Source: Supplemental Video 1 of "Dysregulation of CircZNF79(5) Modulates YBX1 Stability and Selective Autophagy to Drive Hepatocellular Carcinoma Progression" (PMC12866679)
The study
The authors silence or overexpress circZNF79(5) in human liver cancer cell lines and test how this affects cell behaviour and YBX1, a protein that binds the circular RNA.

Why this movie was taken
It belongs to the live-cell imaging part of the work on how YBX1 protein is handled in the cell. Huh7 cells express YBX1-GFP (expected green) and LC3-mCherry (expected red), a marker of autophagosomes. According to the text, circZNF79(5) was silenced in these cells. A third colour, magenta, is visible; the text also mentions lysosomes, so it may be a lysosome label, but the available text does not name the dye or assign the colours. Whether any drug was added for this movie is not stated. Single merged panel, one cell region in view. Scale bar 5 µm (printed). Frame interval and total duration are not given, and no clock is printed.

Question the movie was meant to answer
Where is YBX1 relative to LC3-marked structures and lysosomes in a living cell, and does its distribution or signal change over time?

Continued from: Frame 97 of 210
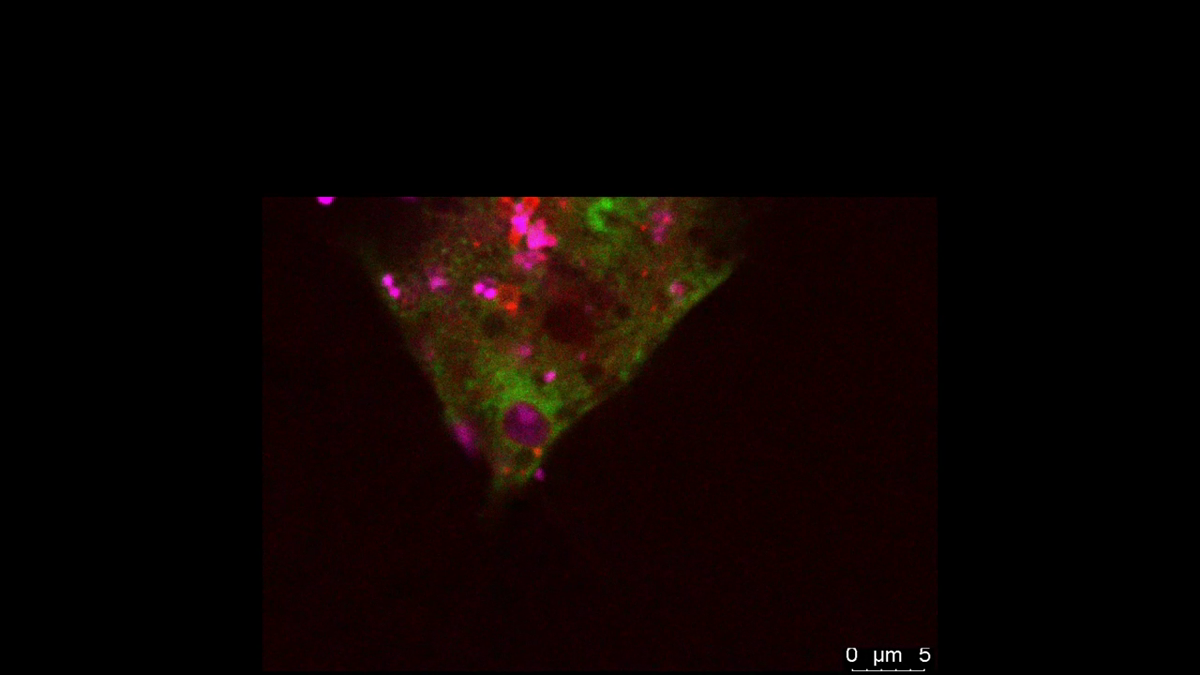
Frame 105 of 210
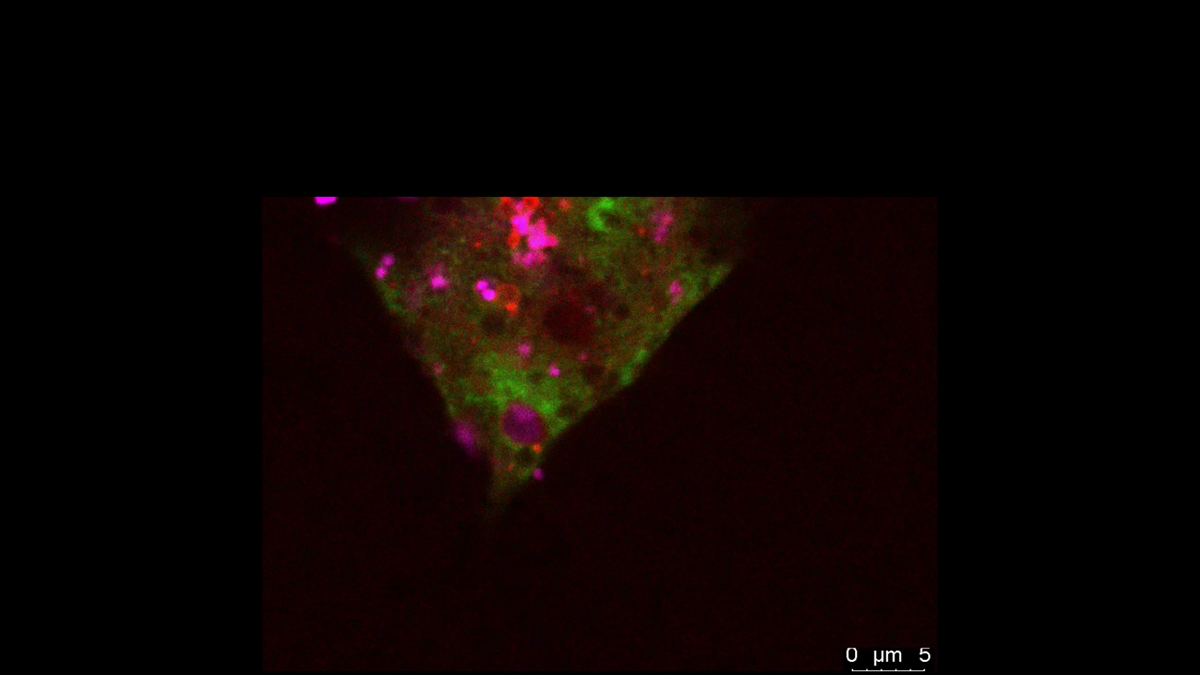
The LC3-positive ring stays against the labelled, probably lysosomal pair across another single-step change, probably one new time point. LC3-mCherry still traces a rim around a dimmer centre with a bright spot on it, neither brighter nor clearly more complete than before. Its survival into a second time point makes a membrane-bound compartment more likely than a chance grouping of puncta. The pair turns slightly but keeps contact, and the label does not spread into the ring. Docking without fusion fits, though an LC3-coated vacuole remains possible. The ring still shows no YBX1-GFP enrichment.

The pair at the cell edge swings round and moves about 1.4 µm farther from the tip. Two successive shifts the same way suggest a directed run, probably along microtubules, rather than the back-and-forth transport I proposed for it.

In the swollen body, the inner patch softens again, as focus or shifting contents could cause. Its LC3 spot remains at the rim, and YBX1 remains cytoplasmic, with a patch at the opposite cell edge now brighter.

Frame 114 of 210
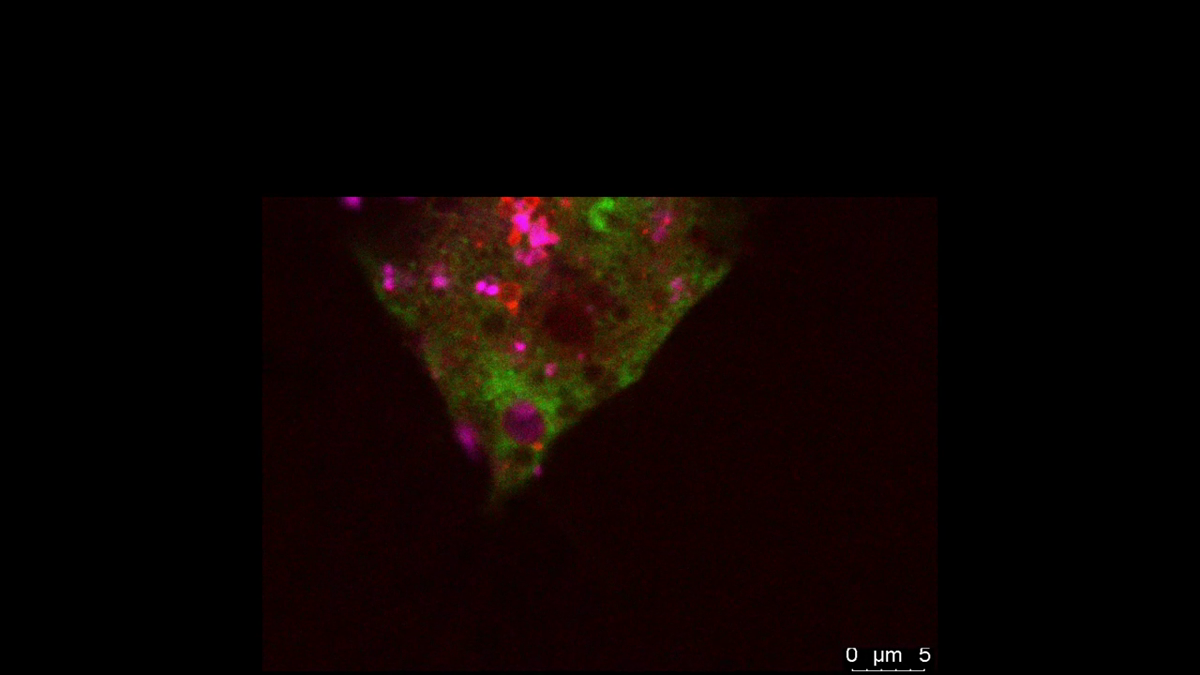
The labelled, probably lysosomal pair stays pressed against the LC3-positive ring through another single-step change, probably one new time point. The pair swings until its two bodies lie nearly in line with the ring, yet one keeps touching it, so a contact that survives several rearrangements looks more like tethering than chance crowding. The ring becomes slightly smaller and more angular, and its LC3 spot tapers outward, as a deforming membrane or a new focal section could produce. No label enters the ring, and YBX1-GFP is not enriched there.

In the swollen body, the patch sharpens into a cap filling the interior-facing part. It has kept that side over several time points, so its contents are probably not mixing freely. The LC3 spot remains at the opposite rim.

The pair at the cell edge turns and moves back about 0.8 µm toward the tip, so the directed run I proposed earlier did not continue; back-and-forth movement fits better. YBX1 remains cytoplasmic.

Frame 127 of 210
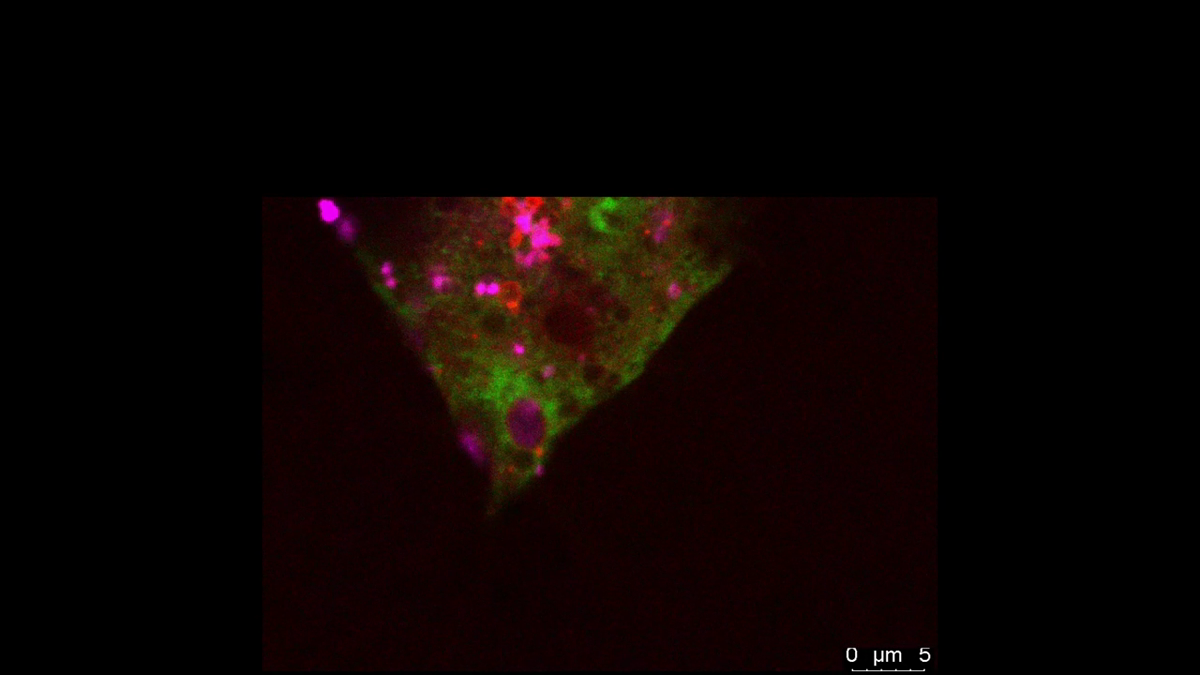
The swollen, probably lysosomal body deforms without visibly fusing or dividing. In a single step, probably one new time point, it becomes an oval about 3.6 by 2.7 µm, so its membrane is probably flexible enough to yield to pressure or pulling from the cytoplasm, though a new focal section could contribute. LC3-mCherry at its border is somewhat stronger against the nearby cytoplasm, as it has been on and off since the start, which fits LC3 on this membrane, as in an autolysosome or in LC3 attachment to single membranes. The LC3 spot stays at the tip-facing rim. The inner cap weakens, but label on the interior-facing side remains about 1.5 times that on the tip-facing side, so the contents are more even without being fully mixed.

Deeper in, the labelled pair turns but still touches the LC3 ring, consistent with tethering without fusion. Two labelled bodies show along the far cell edge, where YBX1 is barely detectable; the brighter was cut off at the edge of view before, and they may lie in a thin margin or outside this cell. YBX1 remains cytoplasmic, but its dense patch at the opposite edge fades, suggesting local redistribution or focus rather than overall loss.

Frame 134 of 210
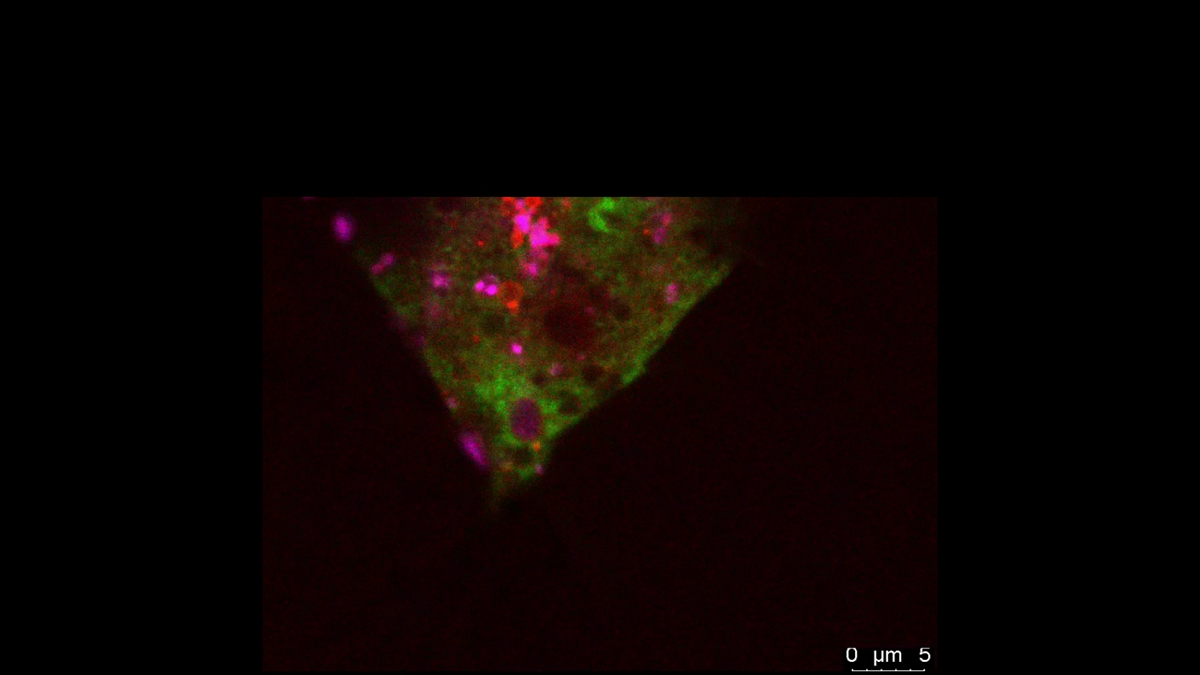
The swollen, probably lysosomal body shrinks in outline from about 3.6 by 2.7 to 3.0 by 2.3 µm, in one step that is probably a new time point. YBX1-rich cytoplasm fills the space around it, small YBX1-free holes nearby sharpen, the extreme tip fades and the inner cap is lost. Such coordinated changes suit a shift in focal section better than membrane loss, so the flexible-membrane reading in my last note was too strong. Its LC3-mCherry outline weakens but still stands above the nearby cytoplasm. The spot at the tip-facing rim persists and again overlaps YBX1-GFP, probably through neighbouring cytoplasm.

Deeper in, the labelled pair stays against the LC3 compartment, whose centre now carries more LC3 signal, as a section grazing its membrane would show. The dim labelled vesicle that has often shown beside the pair is clearer again, so the contact involves a small vesicle cluster rather than two bodies alone. No labelled material visibly enters the LC3 compartment. The pair at the cell edge turns and shifts about 0.9 µm away from the tip. YBX1 remains cytoplasmic, and its edge patch returns, arguing against lasting local loss.

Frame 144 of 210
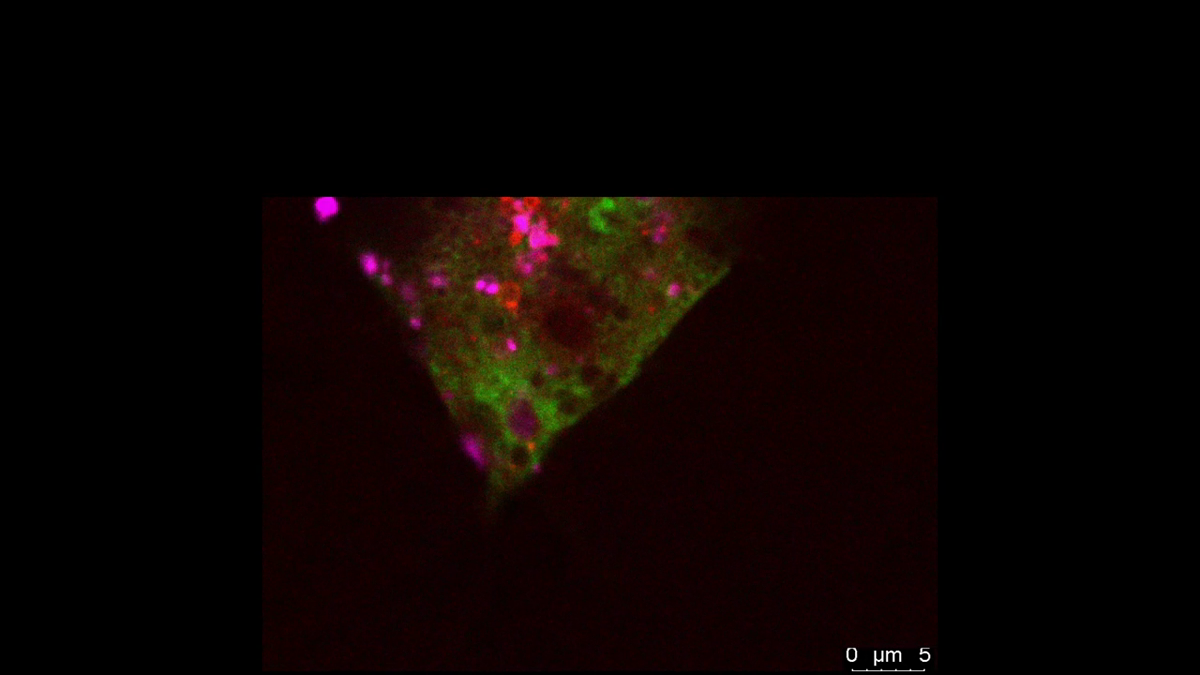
The labelled, probably lysosomal, bodies along the thin cell margin rearrange most, while the deeper contacts persist. In one step, probably a new time point, the elongated body there gives way to several compact bodies strung along the edge, and a strongly labelled body about 1.6 µm across is back in view beyond the visible YBX1 cytoplasm, close to where a similar one lay two time points ago. Transport along the margin could line them up, but fission, focus or a neighbouring cell's organelles could also contribute; the gap is too long to match identities.

The swollen body again tapers toward the cell interior, as it did once before. The recurrence suggests pulling or contact on that side, though no bridge or bud is visible. Its LC3 spot stays at the tip-facing rim, and YBX1-GFP remains low inside.

Deeper in, the labelled pair barely moves and still touches the LC3 ring without label entering it, which further supports tethering. YBX1 stays cytoplasmic; its patch at the opposite edge weakens again, consistent with local fluctuation or focus rather than loss.

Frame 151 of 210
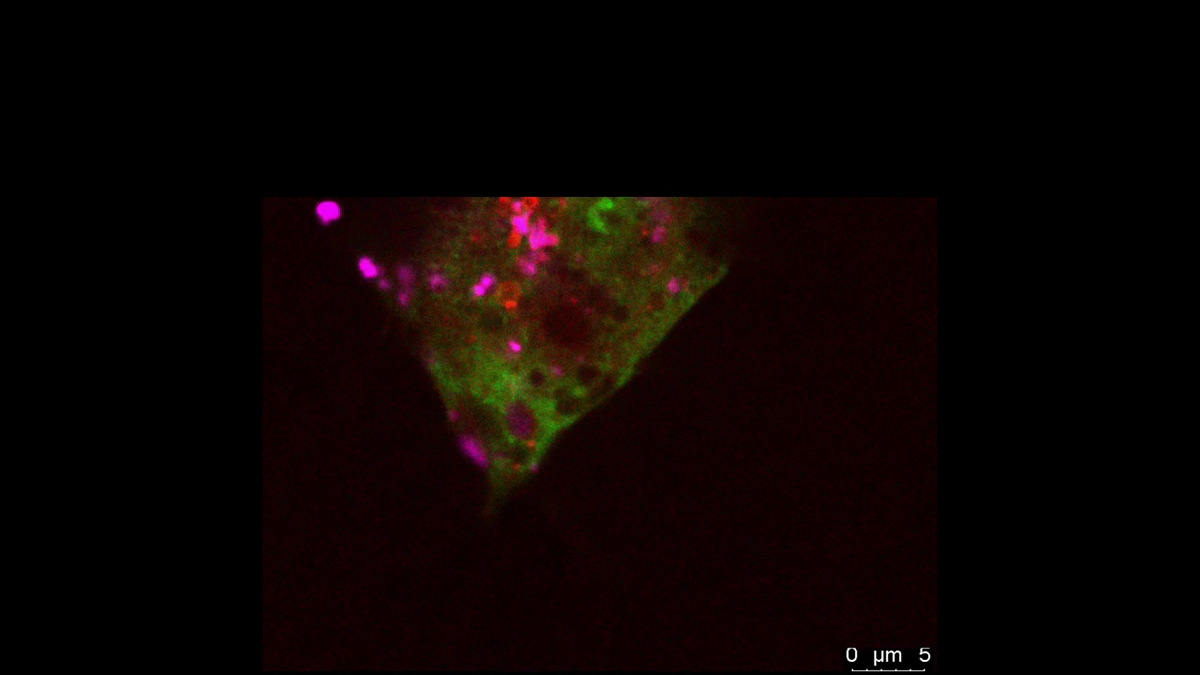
The labelled, probably lysosomal, bodies along the thin cell margin move in opposite directions. Two of them now sit 1-2 µm farther from the tip, while a small one nearer the tip lies about 1.3 µm closer to it, beside an elongated body that stays put. If these are the same bodies, this fits independent, bidirectional transport, probably on microtubules, better than drift of the whole cell.

Deeper in, the labelled pair swings away from its in-line position, and about 0.4 µm now separates its two bright bodies from the LC3 ring. Dim label, probably the cluster's fainter vesicle, still lies in that space, so the cluster as a whole may keep touching the ring while its bright members rearrange. The ring rounds up, keeps its bright LC3 spot and stays free of the label.

The swollen body loses its taper and looks smaller, but nearby YBX1-free holes also sharpen or blur, so focus probably contributes. The LC3 spot stays at its rim without visible fusion. YBX1 remains cytoplasmic.

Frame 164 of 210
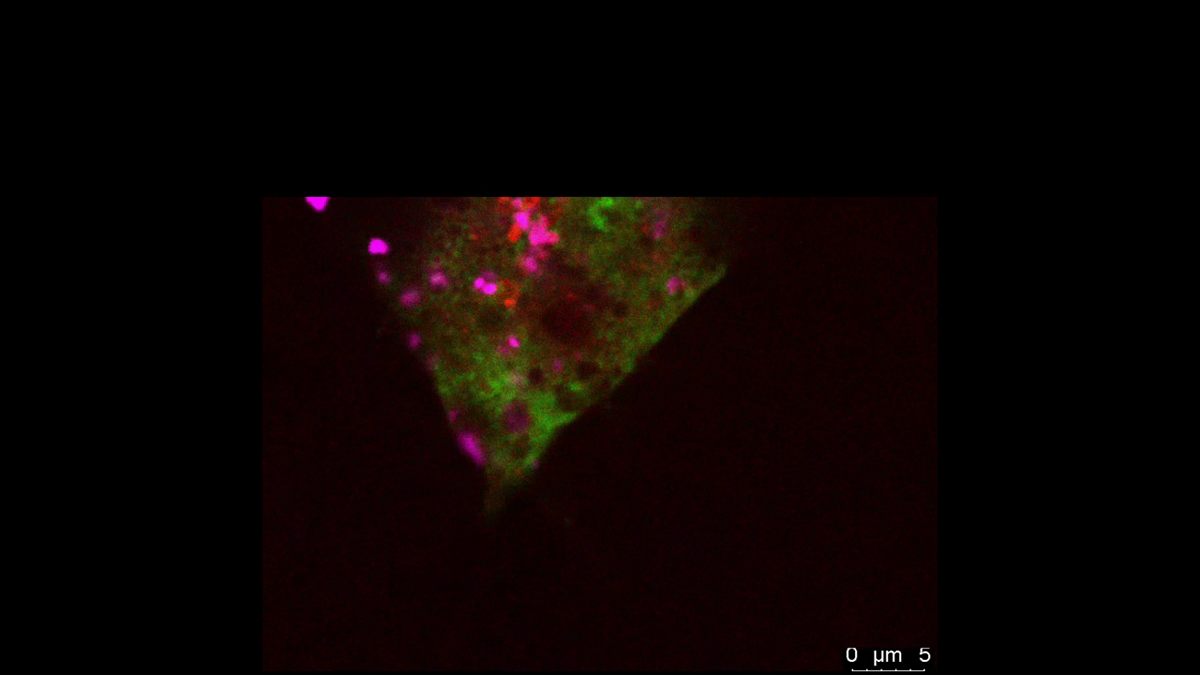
The labelled, probably lysosomal, pair swings back against the LC3-positive ring, closing the small gap seen earlier. It does so in one abrupt step, probably a new time point. Renewed contact supports a loose tether or repeated collisions in crowded cytoplasm. The LC3 ring is fainter and less complete but keeps its spot, and no label enters it.

At the swollen body, the LC3 spot is no longer visible at the tip-facing rim, and YBX1-rich cytoplasm occupies that place. Fusion is possible, but the body's outline hardly changes, no LC3 appears inside it, and the LC3 puncta in the tip fade too, so a focal shift is more likely; a similar dimming was followed by recovery. YBX1-GFP stays low inside, where acid could mask delivery.

Along the thin margin, a bright body sits about 1.5 µm farther from the tip, while dimmer ones appear 1.5-3 µm nearer it. If their identities hold, this again fits bidirectional transport. YBX1 remains cytoplasmic.

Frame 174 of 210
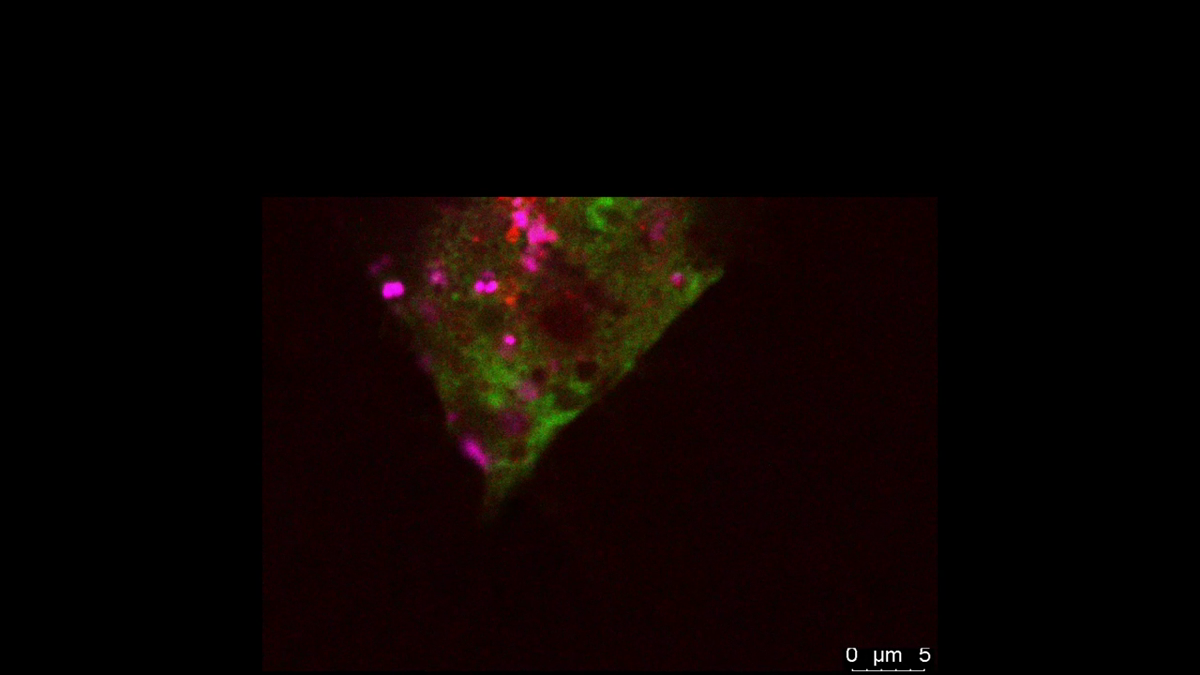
The labelled, probably lysosomal, bodies along the thin cell margin rearrange in one step, probably a new time point. A bright body now sits about 3 µm nearer the tip than the closest bright one before, and the more distant body is gone from view. If the closest body moved, its run reverses the tip-away displacement I proposed last time, fitting bidirectional transport, but the more distant one could have arrived instead. The elongated body near the tip barely shifts, so the whole cell did not drift.

YBX1-GFP gathers into more distinct cytoplasmic patches between the swollen body and the interior. A labelled body there, faint before, is now clearer and seems to overlap YBX1; this could be contact or uptake, but surrounding cytoplasm could supply that signal. The swollen body looks softer and stays low in YBX1, and its LC3 spot has not returned, leaving focus or fusion unresolved.

Deeper in, the labelled pair turns beside the LC3 ring, which fades but keeps its spot.

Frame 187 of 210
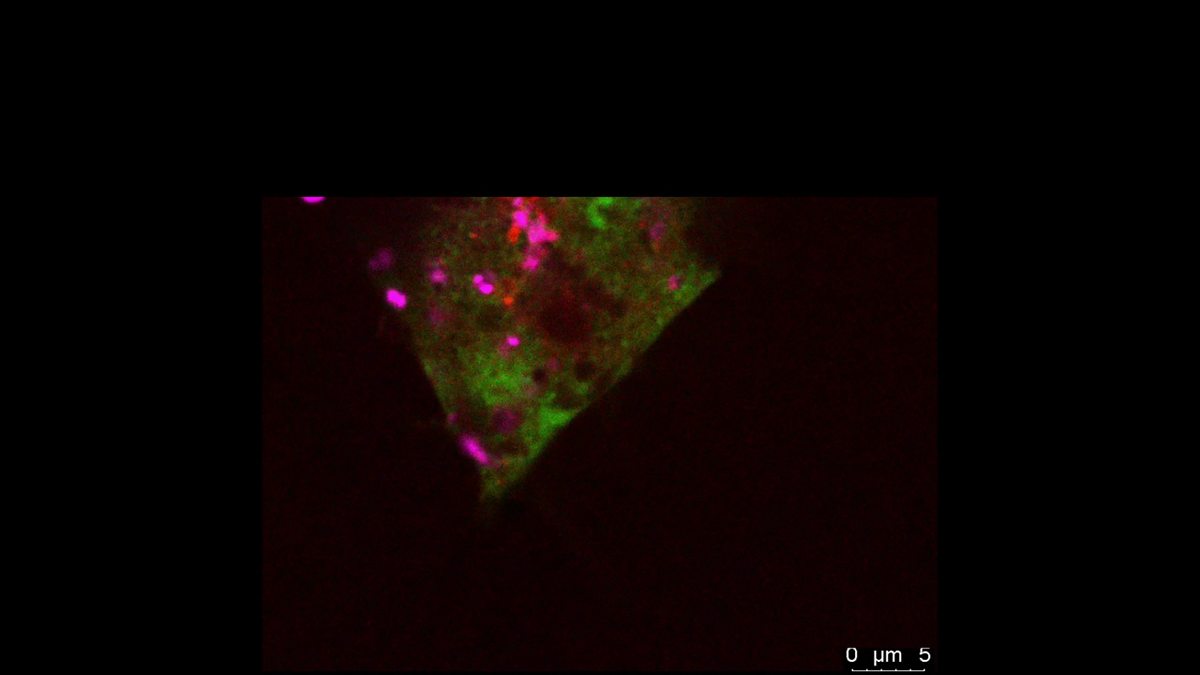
The labelled, probably lysosomal, body that seemed to overlap YBX1-GFP does not hold that signal. In one step, probably a new time point, it fades to a trace while the YBX1 patches around it merge into a broader, more even cytoplasmic zone. Uptake followed by acid quenching could hide YBX1, but the label fades too, so a focal shift or movement of the body is more likely, and my earlier suggestion of contact or uptake is weaker.

The swollen body becomes rounder and shifts about 0.6 µm toward the thin margin. It stays low in YBX1, and its LC3 spot is still missing, with no visible fusion to explain the loss.

Along the margin, the bright body moves about 0.7 µm toward the tip, while the elongated one hardly moves, again fitting independent transport. A second bright body shows again at the edge of view farther from the tip, so the distant one may never have come closer, which favours a run toward the tip by the nearer body. Deeper in, the labelled pair turns again beside the LC3 compartment, whose spot looks more compact; no label visibly enters it, consistent with a loose tether.

